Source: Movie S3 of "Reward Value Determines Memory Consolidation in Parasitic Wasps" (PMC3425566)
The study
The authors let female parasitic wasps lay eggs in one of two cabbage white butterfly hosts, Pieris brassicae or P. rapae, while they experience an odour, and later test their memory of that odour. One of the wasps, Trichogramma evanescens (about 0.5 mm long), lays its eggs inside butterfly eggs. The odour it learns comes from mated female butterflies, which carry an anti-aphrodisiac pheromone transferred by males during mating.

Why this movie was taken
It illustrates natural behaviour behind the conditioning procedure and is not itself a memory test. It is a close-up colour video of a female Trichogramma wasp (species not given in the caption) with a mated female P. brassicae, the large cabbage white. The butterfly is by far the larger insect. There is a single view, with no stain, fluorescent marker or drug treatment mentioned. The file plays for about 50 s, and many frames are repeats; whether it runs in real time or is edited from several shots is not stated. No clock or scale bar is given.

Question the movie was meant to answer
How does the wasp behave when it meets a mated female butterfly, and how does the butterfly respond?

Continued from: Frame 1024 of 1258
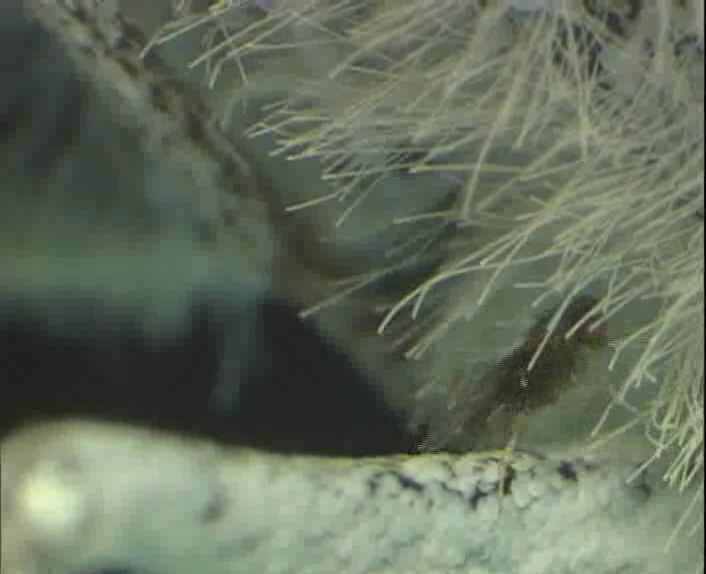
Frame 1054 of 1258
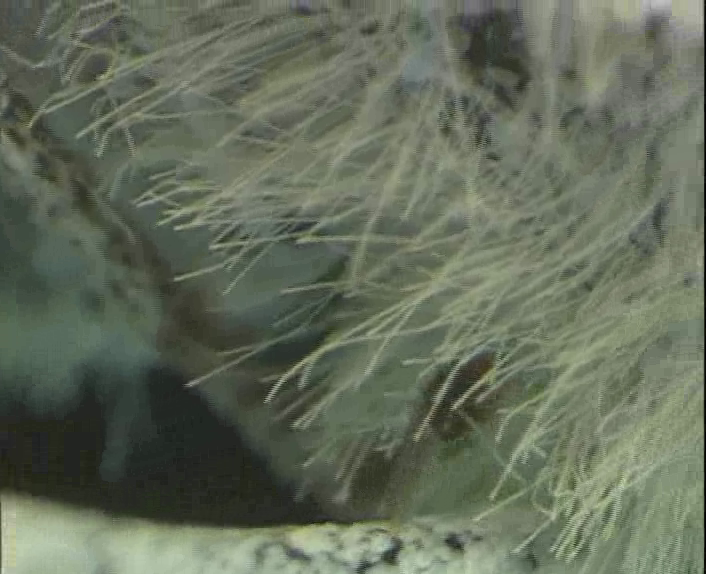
The wasp appears to be shifting its hold from the butterfly's leg to her hairy body, which strengthens the idea of a transfer over another sampling pause. In the first 0.4 seconds or so of playback its head rises by roughly a sixth of its length relative to the hair tips, and its body turns steeper. The long leg that braced it on the femur is lost from view almost at once, so it has probably been lifted, though a hidden leg could still be planted.

The wasp then holds nearly upright for most of a second, wings hanging toward the femur and hairs crossing its head and thorax. Its claws may be gripping hair-like scales or the cuticle behind them, but neither contact is resolved, so full boarding is unproven. The pause could be a search for footholds or for scent.

The butterfly's femur marks and hairs keep their spacing, so the shared drift is reframing. She still shows no withdrawal or shudder.

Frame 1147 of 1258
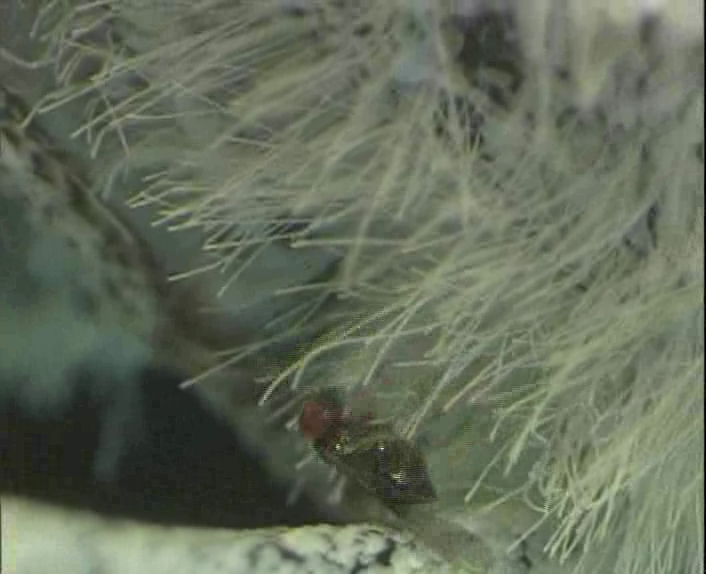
The wasp seems to have moved off the butterfly's femur into her body hairs, but it then reverses instead of burrowing deeper. It hangs nearly upright with its head among the hairs for about 0.6 seconds of playback, sinks by roughly a fifth of its body length, then climbs back until most of it is hidden among the hairs. Over the last 1.3 seconds or so it backs down and its head swings from her body toward the outer hair tips, leaving its abdomen on the body side.

During and after the turn, its wings lie on the side away from the hairs while a thin leg reaches toward them, so it is probably clinging beneath the fringe, belly to the hairs. This strengthens the transfer idea, although a foot hidden on the femur remains possible. The second climb and reversal could be local search, or a detour where densely packed hairs block a body this small.

The butterfly's femur and the hair mass keep their arrangement apart from reframing, and she shows no shudder or withdrawal. Any tug on these hairs is either too weak to trigger her defence or goes unanswered.

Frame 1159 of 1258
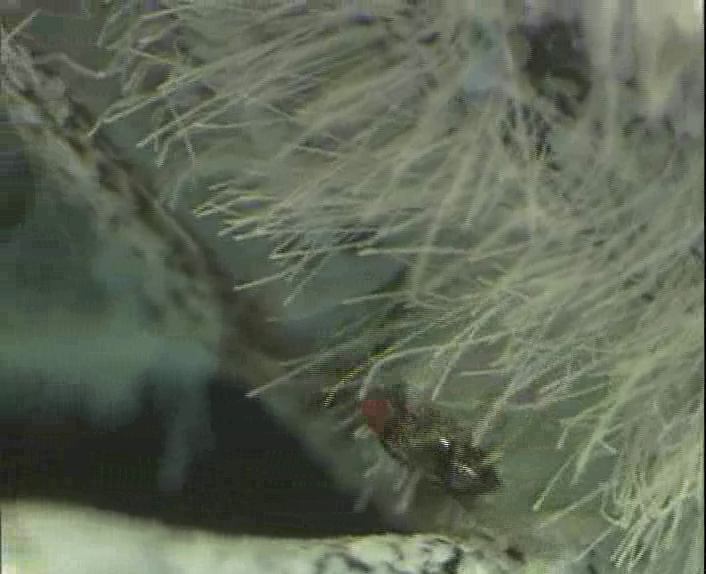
The wasp makes a small postural adjustment after its turn and stays where it is, still clinging under the hair fringe. In the first quarter second or so of playback its abdomen rises toward the fringe by about a tenth to a sixth of its body length, with the head rising less, so the body becomes more level. It then holds this pose, head still under the outer hair tips.

The thin pale appendages beneath its thorax keep their place relative to the butterfly while the body lifts, so they are more likely her own hairs than its legs. Its legs lie on the side facing the fringe and its wings on the outer side, which supports a wasp hanging belly to the hairs and pulling itself closer. Whether its claws hold the hair-like scales or the cuticle behind them is not resolved, so secure boarding of her body remains unproven.

The butterfly's hairs and leg drift together, which is reframing, and she gives no twitch or withdrawal.

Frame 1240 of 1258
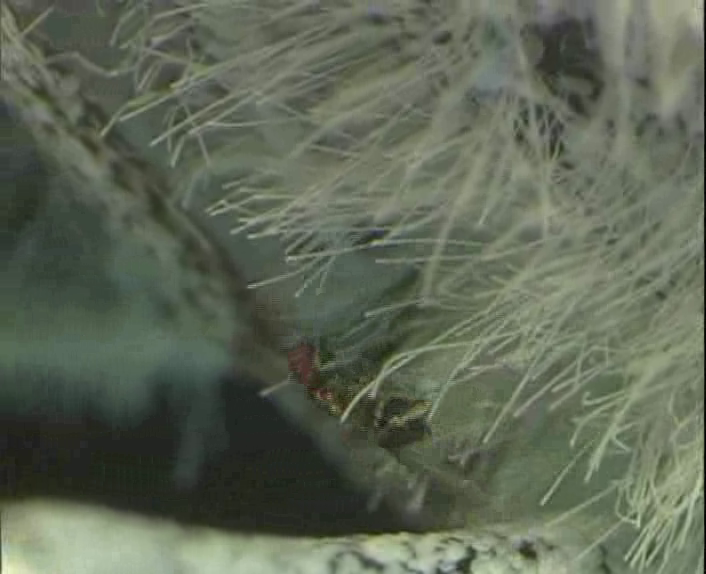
The wasp turns away from the dense middle of the butterfly's hair and walks outward beneath the fringe. For about two seconds of playback it mostly adjusts its posture: its rear sinks, its head swings round and dips, and its antennae at times lift toward the hairs. In roughly the next second it advances about three-quarters of a body length, fastest at first, passing behind the outer hairs.

As it goes, its legs stay on the side facing the hairs and its wings on the outer side, so it is probably clinging to hairs or to the cuticle they spring from, and not standing on the blurred surface beneath. Whether that cuticle belongs to her body or to the base of a leg cannot be seen. The pale appendages below stay behind as it leaves, which confirms that they are the butterfly's own hairs.

The turning and dipping suggest a search for footing or scent before choosing a route. The wasp may have been following odour or avoiding tangled hairs, but neither is testable here. The butterfly's hairs and leg keep their arrangement, with no withdrawal or shudder, so the wasp roams on her unopposed in this shot.

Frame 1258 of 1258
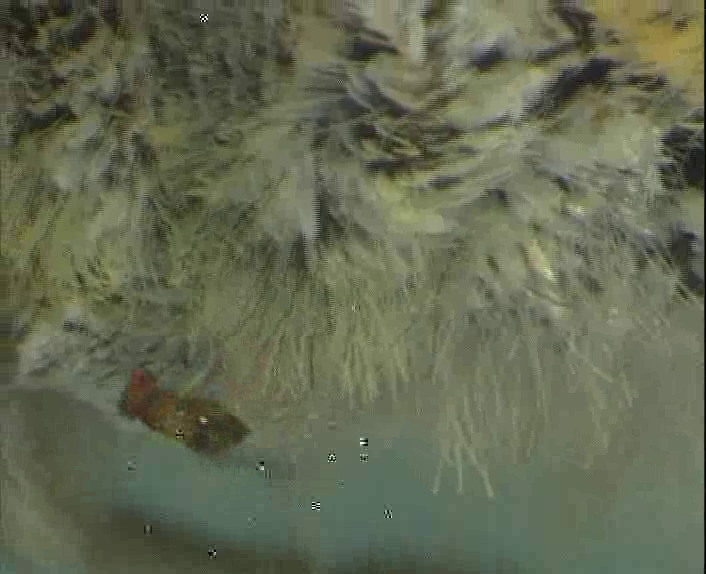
The wasp remains with the butterfly to the end, and after a cut it is beside a broad mat of scales and hair that is probably her thorax. It starts with its head toward the edge of a hair tuft. Within about an eighth of a second of playback it has swung away, and it then walks along the margin, its head gaining roughly three-quarters of a body length after the swing and slowing at the end. This again suggests that it follows the margin of dense hair instead of pushing in, either because hair obstructs so small a body or because local odour or footing guides it. The blurred surface beneath it is not identifiable, so settled attachment to her body remains unproven.

Her hairs keep their arrangement, with no shudder. Across the movie, a wasp walks up to her, boards by the foot and climbs persistently despite repeated leg withdrawals, and later shots show no visible defence. Cuts prevent us from calling that habituation, and the pheromone's role is not tested here.

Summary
A tiny egg parasitoid can use a mated butterfly as both a signpost and a vehicle to fresh host eggs; the male-derived pheromone is the known cue, though its action is not visible here. Times are playback times. The butterfly rests undisturbed until about 4.8 s. After a cut, a wasp walks over the ground behind one front leg, curves round to the foot (by about 8.3 s), climbs on and goes up the tarsus (to about 15 s) without any reaction from her. As it passes the tibia–tarsus joint onto the tibia, she withdraws that leg, and does so about seven times by about 24.5 s, probably through a touch-driven reflex, while the other leg stays planted. The wasp is still aboard after at least five of these swings, but its fate after the last is unseen. In later shots, a wasp crosses a knee and walks up the femur (30–39 s), alternating antennal probing with steps. It reaches into the body hairs, turns back and walks on beneath the fringe, probably belly to the hairs (39–49.6 s), and ends beside hair that is probably thoracic. She shows no visible defence then.

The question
The movie answers this largely. The wasp approaches on foot, boards by the foot (frames 124–250) and climbs persistently toward her body, pausing to probe with its antennae (250–460 and 766–1054), then skirts dense hair instead of pushing in (1114–1258). The butterfly responds with repeated withdrawals of the leg carrying the wasp, without walking or taking flight (about frames 382–658). Most withdrawals fail to dislodge it (430, 484, 529, 556, 592). Later she appears to ignore a wasp (766–1258). Cuts break continuity, so we cannot say that one wasp completed the climb, that it boarded her body securely, or that odour guided it. There is no unmated butterfly for comparison.

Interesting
First, only the wasp-bearing leg withdraws, and it starts when the wasp reaches the tibia. The same wasp spends about six seconds on the tarsus unanswered (226–370), and a wasp on a knee or femur also provokes nothing (766–1054). Tibial touch sensilla could be more sensitive, contact might have to add up over time, or the reflex may wane later. The knee may also belong to another leg. I am moderately sure of the contrast, less of the cause. Touching defined leg sites with a fine hair, in random order and repeatedly, would separate these.

Second, the wasp alternates between raising its antennae, lowering its face to the scales, and walking (766–955). It may switch between smelling air and tasting cuticle. I am fairly sure of the alternation, unsure of its function. High-speed filming on mated, virgin and solvent-washed legs, with pheromone restored, would test it.

Third, the wasp enters the hair fringe, turns away from its dense middle and follows its margin (1054–1258). Hair may act as a physical barrier, or as a handhold at its edge, or local scent may steer it. My confidence is low, with two brief shots. Shaving small patches and tracking wasps, with odour matched, would test this.

